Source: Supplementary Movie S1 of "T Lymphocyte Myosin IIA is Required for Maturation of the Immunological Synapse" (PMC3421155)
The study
The authors use siRNA to lower the myosin IIA heavy chain (MYH9) in mouse CD4+ T cell blasts carrying the AND T cell receptor transgene. They place the cells on a glass-supported fluid lipid bilayer that stands in for an antigen presenting cell, and study the contact (immunological synapse) that the cells make with it.

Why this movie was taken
It compares the synapses of control and knockdown cells live. Left panel, "Ctrl": control siRNA. Right panel, "MyH9 KD": Myh9 siRNA #1. The bilayer carries the antigen I-Ek-MCC (20 molecules/µm2) and the adhesion protein ICAM-1 labelled with Cy5 (200 molecules/µm2). Grey signal is Cy5-ICAM-1; brighter areas are where it has accumulated in the contact with a T cell, through its receptor LFA-1. The T cell bodies themselves are not labelled. One frame per minute, 24 frames; no clock or scale bar is visible, and the time of the first frame relative to adding cells is not stated.

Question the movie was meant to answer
How is ICAM-1 arranged under the cells, and how do the contacts behave over time, with and without MYH9 knockdown?

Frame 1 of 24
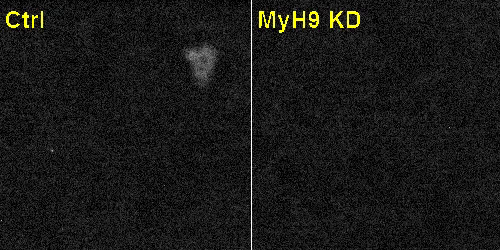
A T cell meeting an antigen presenting cell builds a synapse from two receptor systems: its TCR reads peptide-MHC, here I-Ek-MCC, while its integrin LFA-1 grips ICAM-1. Both ligands diffuse freely in this bilayer, so Cy5-ICAM-1 piles up wherever LFA-1 captures it, and the signal maps adhesion under an otherwise unseen cell. In other work, TCR signalling switches LFA-1 to high affinity, actin polymerizing at the cell edge spreads the contact, and inward actin flow sorts TCR clusters to the centre, with LFA-1–ICAM-1 in a surrounding ring. Myosin IIA contracts actin filaments into arcs within that ring; how far it is needed for ring order and a stable contact is what the knockdown tests.

One control cell has already engaged the bilayer, concentrating ICAM-1 in a wedge-shaped patch, broad and lobed at one end and tapering at the other. ICAM-1 is uneven within it, denser in one lobe, but no clear ring surrounds a cleared centre. This is probably an early, still spreading contact, though a crawling, polarized cell could look similar. No knockdown cell has gathered detectable ICAM-1 yet; with unlabelled cells and unknown timing, that may simply mean none has landed here, so it says nothing about adhesion.

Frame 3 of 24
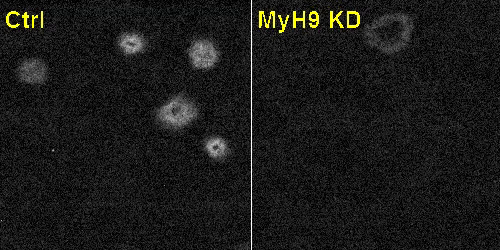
Control cells are landing and sorting their contacts within a minute or two. Five now hold ICAM-1. Three of them, each a fairly even patch or only faintly hollow a minute ago, now have a small cleared centre inside a broad, dense ring. LFA-1–ICAM-1 is being excluded from the middle, probably as inward actin flow gathers TCR–pMHC there, though the TCR is not imaged. The upper cell's contact narrowed slightly while its total ICAM-1 about doubled, so it brightened mainly because LFA-1 captured more ligand; contraction may also have packed that ligand more tightly.

The first control cell rounded from a wedge into a denser disc without widening, so a polarized cell that stopped crawling now fits better than my "still spreading" reading. Its centre is not yet cleared.

The first knockdown contact appeared within the last minute, already a wide, thin, faint ring around a large ICAM-1-poor centre. Reduced myosin IIA therefore does not prevent ring formation here. Weak inward contraction could explain its width, but so could a newly spreading contact, and this is one cell.

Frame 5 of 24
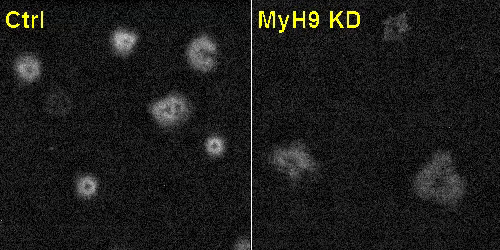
The two populations now diverge after landing. A new control cell, faint a minute ago, has become a compact, dense ring, about doubling its total ICAM-1 as it narrowed. Two knockdown cells that appeared in that same minute, one a broad ring and one a broad disc, instead became ragged or triangular and stayed dim. Yet each already holds about as much ICAM-1 in total as a typical control, spread over a wider contact. They are dim because their LFA-1–ICAM-1 is dilute, not because they capture little. This fits myosin IIA drawing actin and its attached LFA-1 inward evenly. Cell size could contribute, while the matching empty-bilayer background in the two panels argues against a large difference in display scaling.

The first knockdown ring turned lopsided, then shrank to a faint, angular remnant. It lost most of its ICAM-1 as it shrank, so it is probably releasing adhesion, and my "newly spreading" explanation for its width weakens.

Control rings also change: the small lower one holds, the upper one partly refills its centre, and the right-hand disc opens into a C. In other work, such a broken ring marks symmetry breaking before crawling, but this cell has barely moved. Order is therefore not permanent even with myosin IIA.

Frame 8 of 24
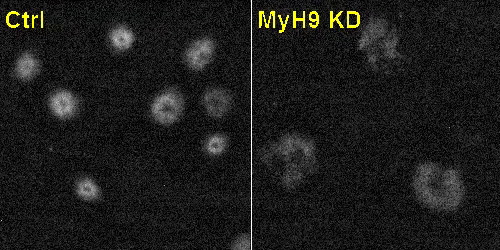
Control cells keep restoring a compact ring, whereas knockdown cells form rings that stay wide and soon break. The central control cell widened its hollow, became notched and ragged, then closed into a round ring. The upper cell reopened its centre, and the barely detectable left-hand contact became a dense disc with a small hollow within three minutes. The first control cell, the one that had opened into a C, became two-lobed and then angular and is still irregular, so control repair is not universal. Another cell has just landed faintly.

Both lower knockdown cells rounded up and cleared their centres into broad rings, so actin flow without full myosin IIA can probably still sort ICAM-1. A minute later one ring had opened into a C and the other was patchy and lopsided. Both remain wider and dimmer than controls minutes after landing, further weakening "newly spreading" as the cause. Probably, too little contractile actin is left to pull the ring tight and hold it evenly.

I was wrong that the upper knockdown cell was simply releasing: it re-expanded into a ragged, shifting contact, so its adhesion fluctuates.

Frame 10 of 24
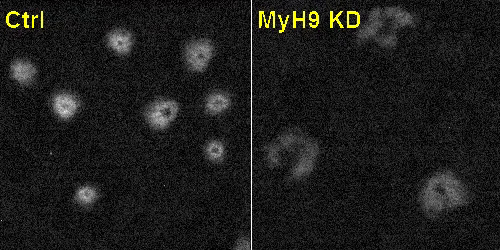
Knockdown cells can repair a ring but not keep it. Within a minute both lower cells closed their broken contacts into complete, broad rings around a cleared centre; a minute later one had reopened into a C and the other was lopsided, its hollow narrowed. This corrects my contrast at frame 8: restoring a ring is not unique to controls. Actin flow, or the remaining myosin IIA, probably still rebuilds it, but with too little contractile linkage to keep tension even around the edge. The upper knockdown cell broke into ragged lobes, then re-formed an angular, gapped contact farther up, so it may be drifting or crawling on patchy adhesion.

The recently landed control cell went from a faint, wide disc to a smaller, denser contact with a slight hollow in two minutes, again tightening as it gathered ICAM-1. The former C-shaped control has closed around a small hollow. Controls still fluctuate: the central cell's ring became thicker on one side, and the left-hand cell's hollow opened, then largely refilled.

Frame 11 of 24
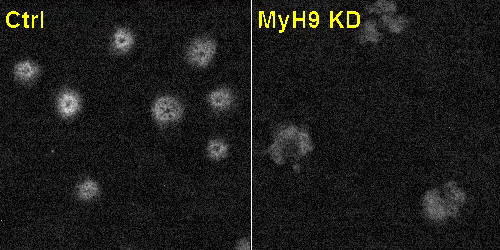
Losing myosin IIA seems to cost the contact its coherence: knockdown synapses are becoming lobed. In the lower right cell, the narrowed hollow has extended into a cleft that cuts in from one edge, leaving two unequal lobes still bridged by a dimmer band; the contact has shifted about half a control-contact width away from the cleft. The upper cell has broken up into several poorly joined islands while shifting farther the same way, so drifting on patchy adhesion still fits. Probably each patch of LFA-1 follows its local actin, with too few contractile arcs joining neighbouring sectors. Yet the left C has drawn in and nearly closed into a smaller, scalloped ring, leaving a small ICAM-1 tag at its gap, so residual myosin IIA or actin flow can still pull some contacts inward.

Control cells rearrange without fragmenting. The central cell evened its lopsided ring into a rounder contact with a small central clearing, and the cell to its left opened a clearer hollow. The lowest cell dimmed and its hollow became less distinct, so control patterns still fluctuate within a continuous contact.

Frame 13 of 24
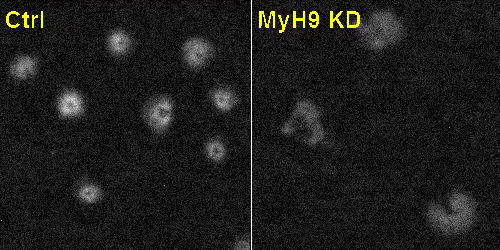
Knockdown contacts are losing symmetry in a directed way: ring defects now look like the rear of crawling cells. The left cell's gap widened within a minute, turning its ring into an arch; by the next minute it was a narrow, angular arch, and both steps carried it away from the open side. The lower right cell's cleft opened into a horseshoe, which also shifted away from its gap, by more than half a control-contact width over the two minutes. Probably actin-driven protrusion continues at the closed front while too little myosin IIA remains to balance tension around the ring.

The upper knockdown cell instead gathered its ragged islands into a broad, dim disc without a cleared centre and stopped drifting. Its fragmentation is therefore reversible.

Control contacts stay compact and nearly in place. The lowest cell regained a clear hollow while the left-hand one refilled, and the central cell became elongated and lopsided with a small shift, so asymmetry is not exclusive to knockdown.

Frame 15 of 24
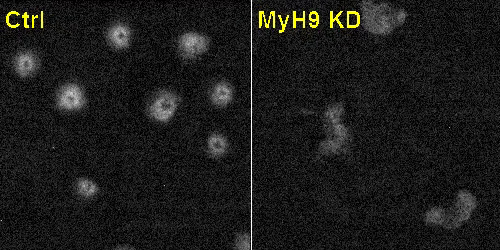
Without full myosin IIA, contacts are changing from rings into thin, lobed bands, and at least one cell is now clearly travelling. The left knockdown arch collapsed within a minute into a narrow strand, leaving an ICAM-1 island behind it. By the next minute the strand was a curved band about one control-cell width from where it began, still moving away from its old gap, and the island had faded to a trace. Other work shows that myosin IIA helps T cells detach LFA-1 at the rear, so weak retraction probably explains the trailing adhesion.

The lower right horseshoe opened into a crescent of two lobes joined by a thinner bridge, but its closed side did not advance. It seems to be losing adhesion near the gap, so my crawling reading fits it less well. The upper knockdown cell had only paused: it is moving again, with a side lobe.

Controls shift together, which is field drift, not migration. The left and upper cells reopened clear hollows, while the upper right cell briefly became two-lobed, then rounded up.

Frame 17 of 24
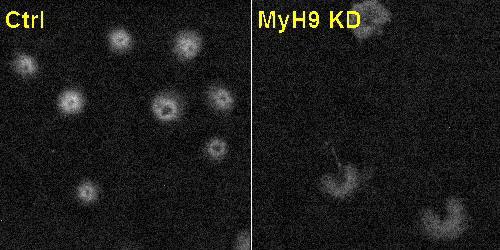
One myosin IIA-depleted cell has turned its synapse into a moving adhesive front. The left knockdown cell advances about one control-contact width per minute and turns as it goes. Its band first condensed into a triangular contact trailing a long, thin ICAM-1-bearing thread back along its path. A minute later it spread into a crescent, closed side leading, with a shorter thread farther forward. That ICAM-1 suggests LFA-1 still grips through a stretched membrane tether; weak rear contraction probably lets it stretch, although the rear does detach eventually.

In the lower right cell, the two lobes merged into a thicker, continuous U that shifted about half a control-contact width, with its closed side moving away from the gap and farther than the controls' shared drift. This partly revives the crawling reading I doubted at frame 15, though the change of shape contributes. The upper knockdown cell reabsorbed its side lobe, moved sideways and became angular and partly hollow.

Controls stay compact and almost in place. The central one stretched, then restored a round ring, while several hollows narrowed.

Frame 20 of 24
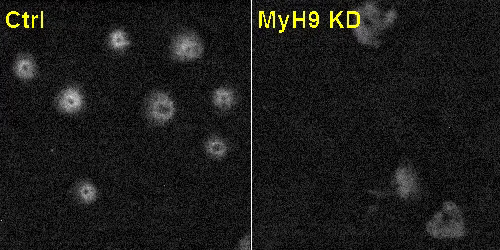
Without full myosin IIA, the left knockdown cell keeps crawling, while its lower right neighbour recloses its synapse. The traveller's crescent first spread into a ragged contact with rear projections, then narrowed to a broad wedge and a hollowless oval as it turned. It covered its longest step, more than a control-contact width, in the last minute, leaving a faint ICAM-1 strand and island behind. Actin protrusion probably drives it while weakly contractile rear LFA-1 adhesions release late; tethers or shed membrane could hold that ICAM-1.

The lower right cell's U bent round into a ring within two minutes, then shrank to a triangular contact with an off-centre hollow, almost in place. Its slow shift away from the gap stopped as the ring closed, so symmetry and arrest go together in this cell. The upper knockdown cell opened a ragged ring, then became lobed and gapped.

Controls stayed put, most with small cleared centres, though the upper right contact broadened and lost its hollow.

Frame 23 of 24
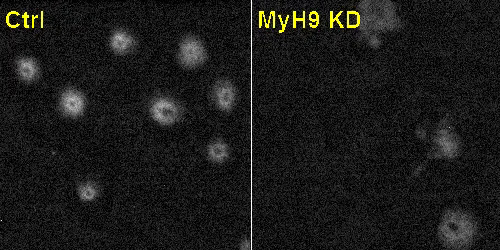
Low myosin IIA does not lock a T cell into either state: one knockdown contact returns to a ring while another crawls on in bursts. The lower right cell rounds its triangle within a minute, and its off-centre hollow then moves to the middle, giving one of its most symmetric rings, broader and dimmer than controls. Actin flow, perhaps with residual myosin, can probably rebalance the edge. Even so, this contact now lies about two control-contact widths from where it landed, and most of that shift came while its ring was open, so it has crept slowly whenever symmetry was lost.

The traveller's pace is uneven, not the steady one I implied at frame 17. It turns into a crescent, slows to about half its pace for a minute while a long tail remains attached, then jumps about one control-contact width as a compact patch, leaving an ICAM-1 strand and a side island. Delayed LFA-1 release at the rear, then sudden detachment, would explain this stick-and-slip movement. The upper cell briefly reforms a ring, then loses its hollow and leaves a small island at its edge as it shifts partly out of view.

Controls remain compact and in place; the central hollow opens, and the right-hand ring elongates.

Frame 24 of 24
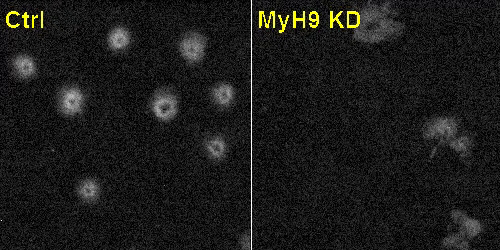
Without full myosin IIA, even a well-centred synapse can come apart within a minute. The lower right knockdown cell loses the symmetric ring it had just rebuilt: its ICAM-1 is now a lobed, angular band, open on one side, with less ICAM-1 in total. Residual contraction or actin flow can therefore restore a ring but not secure it.

The traveller spreads into a broad cap and a smaller lobe, still joined by a narrow neck. A short ICAM-1 strand trails from the rear of the cap, near where the earlier tail was attached; the rest of that tail and the side island are gone, so those adhesions have released or been drawn in. Probably two protrusive sectors pull apart with little contractile actin linking them. The upper cell reopens a ragged hollow and loses its edge island.

Control cells hold compact rings in place: the elongated right-hand one rounds up and the upper right one regains a small hollow. Overall, myosin IIA seems dispensable for gathering ICAM-1 and forming a ring, but important for keeping it tight, coherent and stationary, with the caution that only three knockdown cells were followed.

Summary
The T cell's LFA-1 captures mobile ICAM-1 while, in other work, TCR signalling and inward actin flow sort the contact into a ring, with myosin IIA contracting actin arcs. Time zero here is the first frame, when one control cell had already engaged. By 2 min, three of five control cells had cleared a small centre within dense ICAM-1. New control contacts gained ICAM-1 and narrowed over their first minutes; later they fluctuated, some hollows refilling and reopening, but stayed compact and nearly in place through 23 min.

The three knockdown cells also gathered ICAM-1 and formed rings, about twice as wide and dimmer, by about 2–6 min. The two lower rings broke, re-formed at 8 min and broke again. From about 11 min the left cell became an arch, then crawled in bursts of up to a control-contact width or more per minute, leaving ICAM-1 strands. The lower right cell alternated between horseshoe and ring, creeping about two control widths in all, mostly while open; it rebuilt a symmetric ring at 22 min and lost it a minute later. The upper cell kept changing shape at the edge of view.

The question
Partly answered. Control cells arrange ICAM-1 as compact, dense contacts, usually with a small cleared centre, and hold them in place (frames 8, 13, 17, 24). MYH9-knockdown cells capture at least as much ICAM-1 per contact and can form a ring (frame 9), but spread it over a wider area and open into arches or horseshoes (frames 13, 17) or lobes (frame 24). One clearly migrates and another creeps. Myosin IIA therefore seems dispensable for making a ring but important for keeping it tight and stable. This agrees with myosin inhibitors leaving the ICAM-1 ring visible in fixed cells (PMC3275606) and with blebbistatin causing early loss of synapse symmetry (PMC7049817). The study's companion movie of TCR shows wider knockdown contacts with scattered TCR clusters, where controls gather TCR centrally. The evidence here is limited to three knockdown cells with one siRNA in one field; actin and knockdown level are not shown.

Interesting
First, the travelling knockdown cell leaves ICAM-1 threads and islands that later fade (frames 14–24). LFA-1 may hold through membrane tethers, consistent with poor rear detachment when myosin is inhibited (PMC4136924), or through shed fragments; ordinary synaptic ectosomes carry little LFA-1 (PMC6748831). I am confident of the trails, not their nature. Labelling membrane and LFA-1, with faster imaging, would separate these.

Second, knockdown rings repeatedly break and re-form within minutes (frames 8–11, 17–24). Actin flow, perhaps with residual myosin IIA, may restore symmetry without stabilising it. Confidence is moderate, from mainly two cells. Imaging F-actin and myosin IIA together, and comparing knockdown with blebbistatin (using a non-phototoxic form), would test this.

Third, knockdown contacts are dim yet hold a similar or larger total of ICAM-1 than controls, in nearly twice the area. Loss of myosin IIA may thus dilute LFA-1–ICAM-1 rather than reduce capture. Brightening of new control contacts is mostly added ICAM-1, total signal about doubling in the first minutes, with a smaller part from narrowing. Confidence is moderate: background matches in the two panels, but the images are not calibrated. Calibrated ICAM-1 counts per cell, plus an antibody to active LFA-1, would test this.

